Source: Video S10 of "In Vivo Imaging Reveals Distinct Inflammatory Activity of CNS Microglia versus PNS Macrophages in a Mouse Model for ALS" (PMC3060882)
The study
The authors use time-lapse two-photon microscopy in living, anaesthetised, ventilated mice carrying the ALS-linked SOD1-G93A transgene, to follow microglia in the spinal cord, macrophages in peripheral nervous tissue, and nearby axons at different disease stages, with or without laser cuts of single axons.

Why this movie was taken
It records adjacent central and peripheral nervous tissue simultaneously in one 105-day-old SOD1-G93A mouse (clinical stage). The upper part is the lateral column of the lumbar spinal cord; the lower part is an adjacent ventral root. Green is EGFP expressed from the Cx3cr1 locus (microglia, macrophages, monocytes); red is EYFP in projection neurons and their axons, recoloured for display. Rostral is left. No laser lesion is mentioned for this movie. Each frame is a maximum intensity projection of a z-stack, about 73 s apart, for 45 min (printed clock 0 to 45 min). Scale bar 20 µm.

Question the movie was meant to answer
How do the green cells in the spinal cord and those in the ventral root each behave over this period, in shape, movement and position?

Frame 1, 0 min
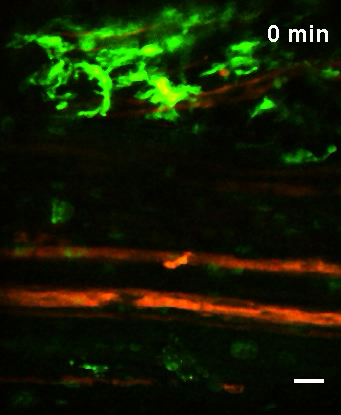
Two branches of the mononuclear phagocyte family share this field. Microglia reside in the lateral column of the spinal cord, while macrophages occupy the adjacent ventral root, where motor axons leave the cord; both, along with monocytes, express EGFP from the Cx3cr1 locus. In healthy cord, microglia hold small, fixed cell bodies and continually extend and retract fine processes to survey their surroundings. Wild-type ventral roots hold very few macrophages, but in SOD1 rats they increase with disease and some encircle axons (PMC2825214). In SOD1-G93A mice motor neurons and their axons degenerate, so the movie asks how each population behaves in the same animal at clinical stage.

The cord microglia already look reactive: they crowd together, with strong EGFP, thickened bodies and short, stout processes instead of fine, evenly spaced arbors. One curves around an unlabelled space roughly 30 µm across, perhaps a vessel or swollen tissue element. In the root, EGFP cells are dimmer and scattered. Several are rounded or compact, some lying against axons, but one is an irregular, lobed cell about 30 µm long with granular EGFP. Two thick EYFP axons run through the root; one narrows sharply, possibly at a node of Ranvier or a break, and thinner labelled segments nearby look discontinuous, which could mean degeneration or axons leaving the imaged volume. A single frame cannot yet show whether any of these cells is moving.

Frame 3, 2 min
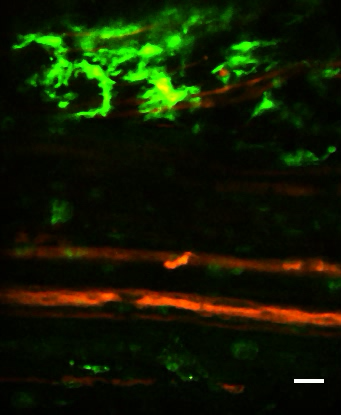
The cord microglia are actively remodelling their processes while their cell bodies stay put, so their reactive shape does not mean they are immobile. Within about two minutes, the brightest cell rearranges the broad lobes it lays over an EYFP axon, and the cell curving around the unlabelled space lengthens its lower arm by several micrometres. Near a small, round EYFP-positive profile, perhaps an axonal fragment or an axon seen end-on, one process shortens while another grows from beneath the profile and reaches the neighbouring EYFP axon. Neighbouring arms moving in opposite directions point to local actin-driven extension and retraction, probably surveying or probing nearby tissue. Contact alone does not show engulfment.

The root macrophages, including the lobed one, keep their positions and outlines, with no comparable process activity so far. One root axon dims in patches without changing course, more likely from a slight focal shift than from fragmentation, so small brightness changes in the dim macrophages should not be read as movement either.

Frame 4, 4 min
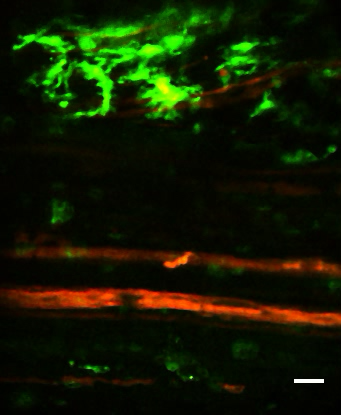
The cord microglia keep reshaping their edges around anchored cell bodies, and neighbouring parts of one cell are doing different things. On the brightest cell, the separate finger-like lobes facing the curved cell broaden and partly merge, while the lobes lying across the EYFP axon thin and leave more of it exposed. Just above, another process extends about 3 µm toward the curved cell and ends in a small bulb. The curved cell keeps its lower arm, but its fine side spikes change along both margins. This probably reflects local actin assembly and disassembly, with membrane being redistributed within the cell, rather than migration. The axon keeps its course, so contact still gives no sign of removal.

Some upper microglia brighten together, so a small focal shift may contribute there. The root macrophages hold their shape and position. The thick root axon fills in again on both sides of its fixed narrowing, which supports the earlier focal explanation and argues against fragmentation.

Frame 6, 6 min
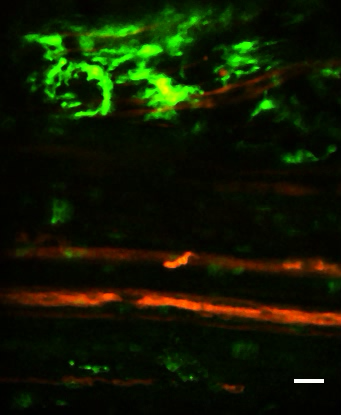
The microglia around the unlabelled space are reaching into it, although they already bordered it on most sides at 0 min. A rounded bulb on the side away from the curved cell becomes a finger whose tip lies about 9 µm farther into the space than a minute earlier, and small hooked projections grow from the curved cell's inner edge. Published damage-directed processes advance at about 1.6 to 2.6 µm per minute (PMC6513965), so this is unusually fast and part of the finger may already have been there outside the sampled depth. The curved cell's lower arm becomes slightly shorter and blunter, so the cells are not tightening uniformly. These processes are probably probing whatever fills the space, perhaps a swollen axon, myelin profile or vessel; a projection can fake enclosure, and nothing shows uptake.

Beneath the small EYFP profile, the microglial process holds its contact with the axon. The most rostral microglia withdraws a process by several micrometres, while its cell body stays put. The root macrophages remain stationary. The root axon dims again at its fixed narrowing, still consistent with a focal shift.

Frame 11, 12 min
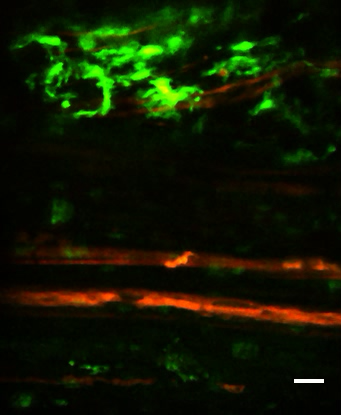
The cord microglia keep exchanging one process for another. The finger that reached into the unlabelled space pulls back within two to three minutes to a compact bulb, which then persists, while the curved cell's main arm stays. Such a quick reversal fits probing better than progressive wrapping.

The brightest cell splits its merged lobes back into separate fingers facing the curved cell, and a small bulb forms at its opposite edge over the axon. The compact body above it stretches an arm that meets the curved cell at 10 to 11 min, then thins again. Beside the small EYFP profile, the process that had reached the axon below lets go after about 9 min and shortens, while another extends several micrometres rostrally. The most rostral microglia also sends out a thin process late in the interval, and the microglia nearer the root raises a process toward the cord axon. Local actin turnover probably drives this, with the cell bodies anchored.

The root macrophages again show no displacement or comparable reshaping.

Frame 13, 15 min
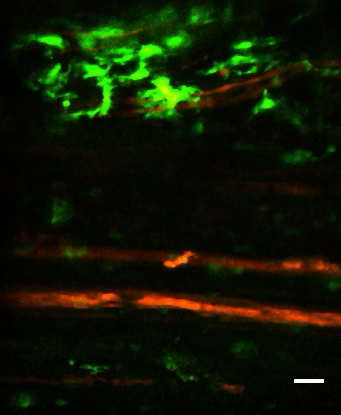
The microglia are still redistributing their processes around fixed cell bodies, and one body is changing which neighbour it joins. Above the brightest cell, the lower of two compact bodies has been tied to the body above by a fainter link since 0 min; it raises a short knob by 14 min, and by 15 min the link has thickened into a continuous neck. Over the same few minutes its bridge to the brightest cell thins until the two stand apart. This may be one cell shifting cytoplasm between its lobes, or processes of separate cells making and releasing contact. In a projection it could also be overlap at different depths, so it does not show fusion.

The curved cell's lower arm lengthens again by a few micrometres along the unlabelled space, again favouring repeated probing. The compact bulb across the space persists. The brightest cell absorbs its small bulb into a broader lobe over the axon, which keeps its course, and a more caudal microglia begins to spread a process over the same axon bundle.

The thin process of the most rostral microglia fades, through withdrawal or loss of focus. Root macrophages and the axonal narrowing remain in place.

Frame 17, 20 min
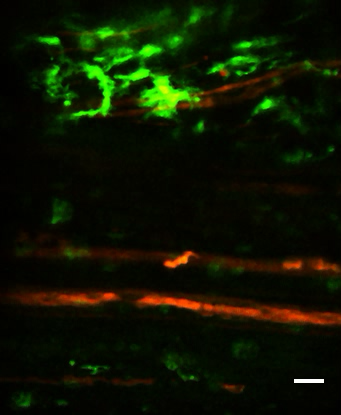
The cord microglia break one contact while remodelling others. The neck joining the two compact bodies thins by 16 to 18 min and is thinnest at 19 min, leaving the bodies in place with a faint strand between them, while the lower body joins the brightest cell again by 19 to 20 min. This argues against fusion and fits a link that thickens and thins. The lower body's arm meets the curved cell from 16 to 19 min, then a gap reopens by 20 min. A fainter branch also appears beneath that arm from 18 to 19 min.

A more caudal microglia flattens a lobe roughly 8 µm long across the EYFP axons at 16 to 18 min and draws it back by 19 min, leaving the axons on an unchanged course. The brightest cell again merges its fingers into a broad, spiky-edged sheet. From 18 min the most rostral microglia extends a thin strand toward the unlabelled space. The curved cell thickens its upper bend, while its lower arm and the bulb across the space persist. Actin turnover probably drives these local, reversible changes.

The root macrophages still neither reshape comparably nor move, and the nearby axons keep their courses.

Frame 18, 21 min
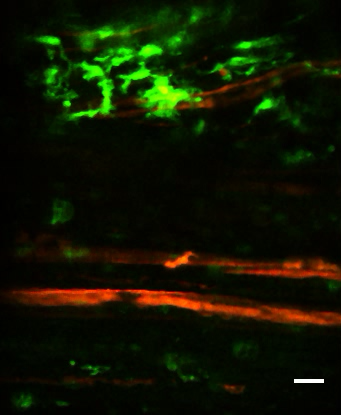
The cord microglia remodel at their usual pace this minute, while the two thick root axons change far more than any EGFP cell. The lower compact body draws its arm a further 3 µm away from the curved cell, and the branch beneath that arm, faint since 18 to 19 min, becomes a distinct downward process. The thin strand from the most rostral microglia, present since 18 min, now reaches about 15 µm toward the unlabelled space and is more continuous. The curved cell narrows sharply between its upper bend and shaft. Because the cord as a whole changes no more than in other minutes, these are probably real, local movements.

In the root, a continuous EYFP strip appears along one edge of the thick axon past its narrowing, and a similar strip along the neighbouring axon. The root macrophages and cord axons do not change with them, so the root axons probably moved briefly in depth while their planes were scanned. The strip may be the edge of the same axon or a second fibre beside it, so it does not show whether the axon is intact at the narrowing. The root macrophages keep their shapes and positions.

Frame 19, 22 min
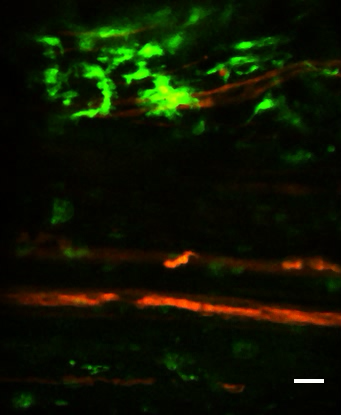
The cord microglia keep remodelling at an ordinary pace, and the clearest event is in the lower compact body. It draws its arm a further 3 to 4 µm away from the curved cell but keeps the new downward branch, now short and pointed at the end of the shortened arm, so this cell has redirected a process rather than simply lost one. It also keeps a short knob toward the body above, with only a thin connection. The strand from the most rostral microglia loses its far end and remains as a hook several micrometres long, which could be retraction or loss of focus. The curved cell keeps the notch between its upper bend and shaft.

In the root, the EYFP strip past the narrowing almost vanishes while the thick segments on either side stay bright, and the strip along the neighbouring axon fades with it. A structure that comes and goes within a minute without any change in course is explained better by a brief depth shift of the root axons than by axonal growth or breakage, so node, constriction or break remains unresolved. Root macrophages keep their positions and outlines.

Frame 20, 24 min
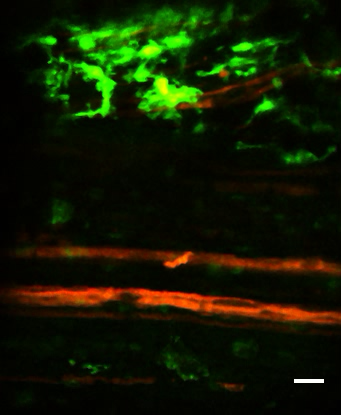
The imaged depth has jumped in cord and root together, restoring much of the brightness seen at 0 min, so this interval reveals more of the existing cell shapes than it shows new behaviour. In the cord, the microglia nearest the root again show long, thin processes. One runs about 14 µm from its cell body to a bulb; the two were visibly joined in the first minutes and only looked separate as the link faded, so the process was there all along. Another thin process extends rostrally close by. Some reactive-looking microglia therefore keep fine branches that drop out of the sampled depth. The curved and brightest cells keep their positions.

In the root, the outer lobes of the irregular, 30 µm macrophage become clearer, still in place, and the other macrophages do not move.

The neighbouring axon fills in along its length, so its earlier gaps were not fragmentation. The EYFP strip returns past the narrowing, with a dark seam separating it from part of the thick axon, which favours a second, adjacent fibre but leaves the narrowing unresolved.

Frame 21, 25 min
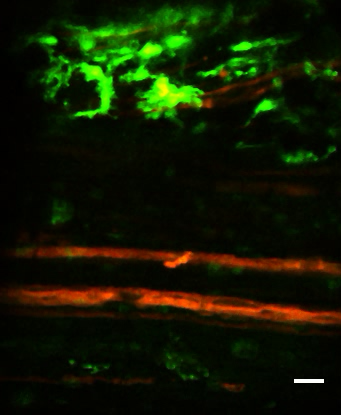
The most convincing activity is local reshaping of the brightest microglia, whose body stays anchored while it pushes a rounded lobe, a few micrometres across, over a stretch of EYFP axon that was exposed a minute ago. It also shows a faint new process below, and its edge facing the curved cell becomes more spiky. Actin-driven protrusion probably explains the lobe, which resembles the bulb formed here at 12 min, so this is more likely repeated contact than progressive engulfment.

The lower compact body extends its arm about 3 µm toward the curved cell, leaving a gap. The curved cell loses its outer knob and evens out into a thicker shaft, while the process across the unlabelled space shrinks to a dot, again not enclosing it.

Depth has partly shifted back: the thin microglial process near the root fades, as does the EYFP strip past the narrowing, so the fainter changes are uncertain. The lobed root macrophage keeps its position and general outline.

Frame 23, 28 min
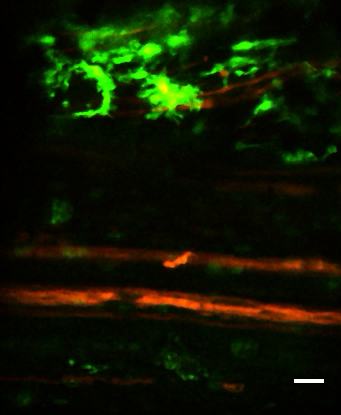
The cord microglia quickly reverse several of their latest contacts, their cell bodies still anchored, so they look engaged in repeated probing rather than sustained engulfment. The brightest cell's rounded lobe over the EYFP axon frays into a small loop by 26 min and is smaller by 28 min. Beneath it, the lobes thin, exposing more axon on an unchanged course, and short branched processes form below. Its spikes facing the curved cell regroup into fewer, broader fingers.

The curved cell's smooth shaft turns serrated along both margins, and its upper bend sends a thin process rostrally, narrowing the gap in the ring. More EGFP dots appear inside the unlabelled space, perhaps process tips sampled end-on. The lower compact body keeps a thin link to the body above until 26 min and loses most of it by 28 min, another argument against fusion. Beneath the small EYFP profile, a microglial process again reaches the axon below by 28 min, as it did in the first minutes.

Root macrophages stay in place without comparable reshaping. One thick root axon dims rostrally, so tissue depth is still drifting and the faintest changes in the cord are uncertain.

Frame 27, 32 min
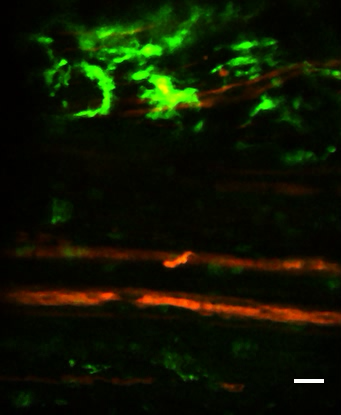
The cord microglia are still trading processes around anchored bodies, and the clearest event is a fast withdrawal after a slower build-up. From 29 to 31 min the lower compact body thickens its arm toward the curved cell and is continuous with the top of the brightest cell, as it was in the first minutes. By 32 min the arm has shortened by about 9 µm into a compact lump, widening the gap. The lower compact body may therefore be a lobe of the brightest cell rather than a separate cell. Actin-driven retraction probably explains the loss, since neighbouring cells and axons change no more than usual in that minute.

The brightest cell loses its small loop over the axon by about 30 min and gathers its spikes into broader lobes, while the axon keeps its course. The curved cell briefly grows small inner and outer knobs, then loses them. Across the space, parallel thin processes give way to a bulb and fragments. Caudal to the microglia nearer the root, a compact EGFP profile about 7 µm across appears from 30 min where only faint signal lay before, perhaps a process tip or small cell entering the sampled depth.

Root macrophages stay in place; the lobed one begins to show a faint projection on its rostral side.

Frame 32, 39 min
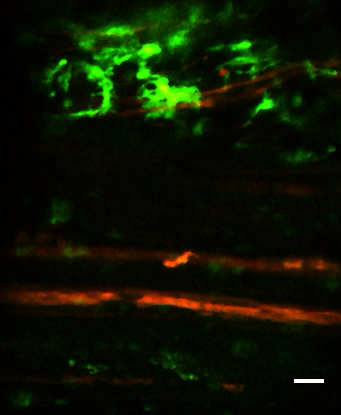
The most rostral microglia disappears from the sampled volume in this interval: its body, already dimming and without its long processes, fades to background by 38 min. Nearby microglia and the EYFP fibre beside it keep their brightness, so a general loss of focus does not explain this. The cell may have moved or been carried out of depth, but it is not seen travelling sideways.

The other cord microglia rework their edges around anchored bodies. The brightest cell opens a gap several micrometres across toward the curved cell by 35 min and rings it by 38 to 39 min, while a thin strand briefly bridges a second gap on its caudal side at 38 min. Neighbouring fingers probably curl and touch at their tips. Cup-like engulfment is possible, but no labelled material is seen inside. The lower compact body rounds up, stays joined to the brightest cell and regains a neck to the body above by 39 min; repeated linking still does not mean fusion. The curved cell thins and becomes perforated from 38 min. Beneath the small EYFP profile, the process to the axon is gone at 36 min and back by 39 min, and the profile persists.

The root macrophages stay in place, but the lobed one extends its rostral projection to a distinct tip about 5 µm from its body, a slow change not matched by the still neighbours.

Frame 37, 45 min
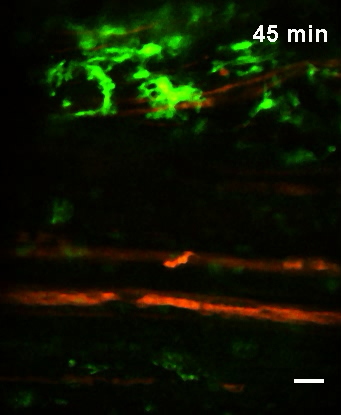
The cord microglia end the movie still reshaping around anchored bodies. The brightest cell opens its ringed gap at 40 min, encloses two at 42 min, opens again at 44 min and shows two small loops, each 4 to 5 µm across, facing the curved cell at 45 min. Rings that form and part within one to three minutes, with no visible labelled cargo, fit fingers repeatedly touching better than completed engulfment. The lower compact body keeps its neck to the body above until about 44 min, then flattens and is only faintly linked to both neighbours by 45 min, so the lobe reading remains unproven.

The curved cell fills in its perforations, and its rostral bridge over the unlabelled space is distinct only at 41 min. Nearer the root, another microglia, which has raised and withdrawn a process toward the axon several times, extends it about 10 µm by 41 min and keeps it. The compact EGFP profile beside it persists, and the most rostral microglia does not return.

The root macrophages hold their places. Two reshape slowly: the lobed one keeps its new rostral tip, and a smaller one that was a compact bar at 0 min is now forked. Over 45 min, reactive microglia are far more motile than macrophages, without visible sideways migration. Neither visibly removes an axon.

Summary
Microglia in the cord and macrophages in the root share Cx3cr1-EGFP but face different tissue. In this clinical-stage mouse, the cord microglia are already reactive at 0 min: crowded, with thick bodies and stout processes. They then remodel continuously around anchored bodies, probably by local actin turnover. Around an unlabelled space, a finger reaches about 9 µm inward at 6 min and is withdrawn by 9 min; the ring never closes for good. The brightest cell repeatedly merges and splits its fingers, pushes a lobe over an EYFP axon at 25 min, withdraws it by 28 min, and opens and closes small loops from 38 to 45 min. Links between neighbouring bodies thicken and thin throughout, arguing against fusion. This reversibility fits repeated probing better than sustained engulfment. One rostral microglia disappears between 30 and 38 min, and a compact EGFP profile appears elsewhere from 30 min. Root macrophages stay in place; two reshape slowly, the others hardly at all. Contacted cord axons keep their courses, and no axon is visibly removed.

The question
Microglia change shape continually: processes extend, retract and regroup within one to three minutes, while the bodies that remain visible stay within about 3 µm. Root macrophages do not migrate. Most keep the same outline from 0 to 45 min, but the lobed one extends a rostral tip about 5 µm long after 30 min and a smaller one changes from a bar to a fork, so they are slow rather than inert. The movie answers sideways migration clearly: none is seen. It does not settle movement in depth, because one microglia is lost from view while its neighbours stay bright. The whole imaged depth jumps only once, at 24 min, with slow drift otherwise; the brief change at 21 min involves only the root axons. Macrophages are dim, so finer movements could be missed. One animal cannot establish how general this difference is, or that disease causes it; another clinical-stage recording from this study shows lateral-column microglia that do migrate.

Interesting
1. Microglia surround an unlabelled space roughly 30 µm across throughout, despite constant process turnover. It could be a vessel, or a degenerating cell or swollen myelin attracting them. Its persistence is clear, its identity unknown. Intravascular dye and myelin or neuronal labels, followed by electron microscopy, would identify it.

2. The brightest cell makes transient loops, about 4 to 5 µm across, that form and part within one to three minutes (38 to 45 min). They could be phagocytic cups, or only fingers touching; their quick opening favours touching. I am confident they form, but not that they are closed in three dimensions. Single z-planes with a membrane-exposed phosphatidylserine probe and a lysosomal marker would separate these.

3. Microglia touch the same stretches of cord axon repeatedly: one process beneath a small EYFP profile reaches the axon at 2 to 9, 28, 31 to 34 and 39 min, and a more caudal cell flattens a lobe over the axons at 16 to 18 min and again later. They could be sensing axonal damage, or simply probing whatever lies within reach. The contacts are clear in projection, true membrane contact is not. Axonal calcium imaging with single z-planes would test it.

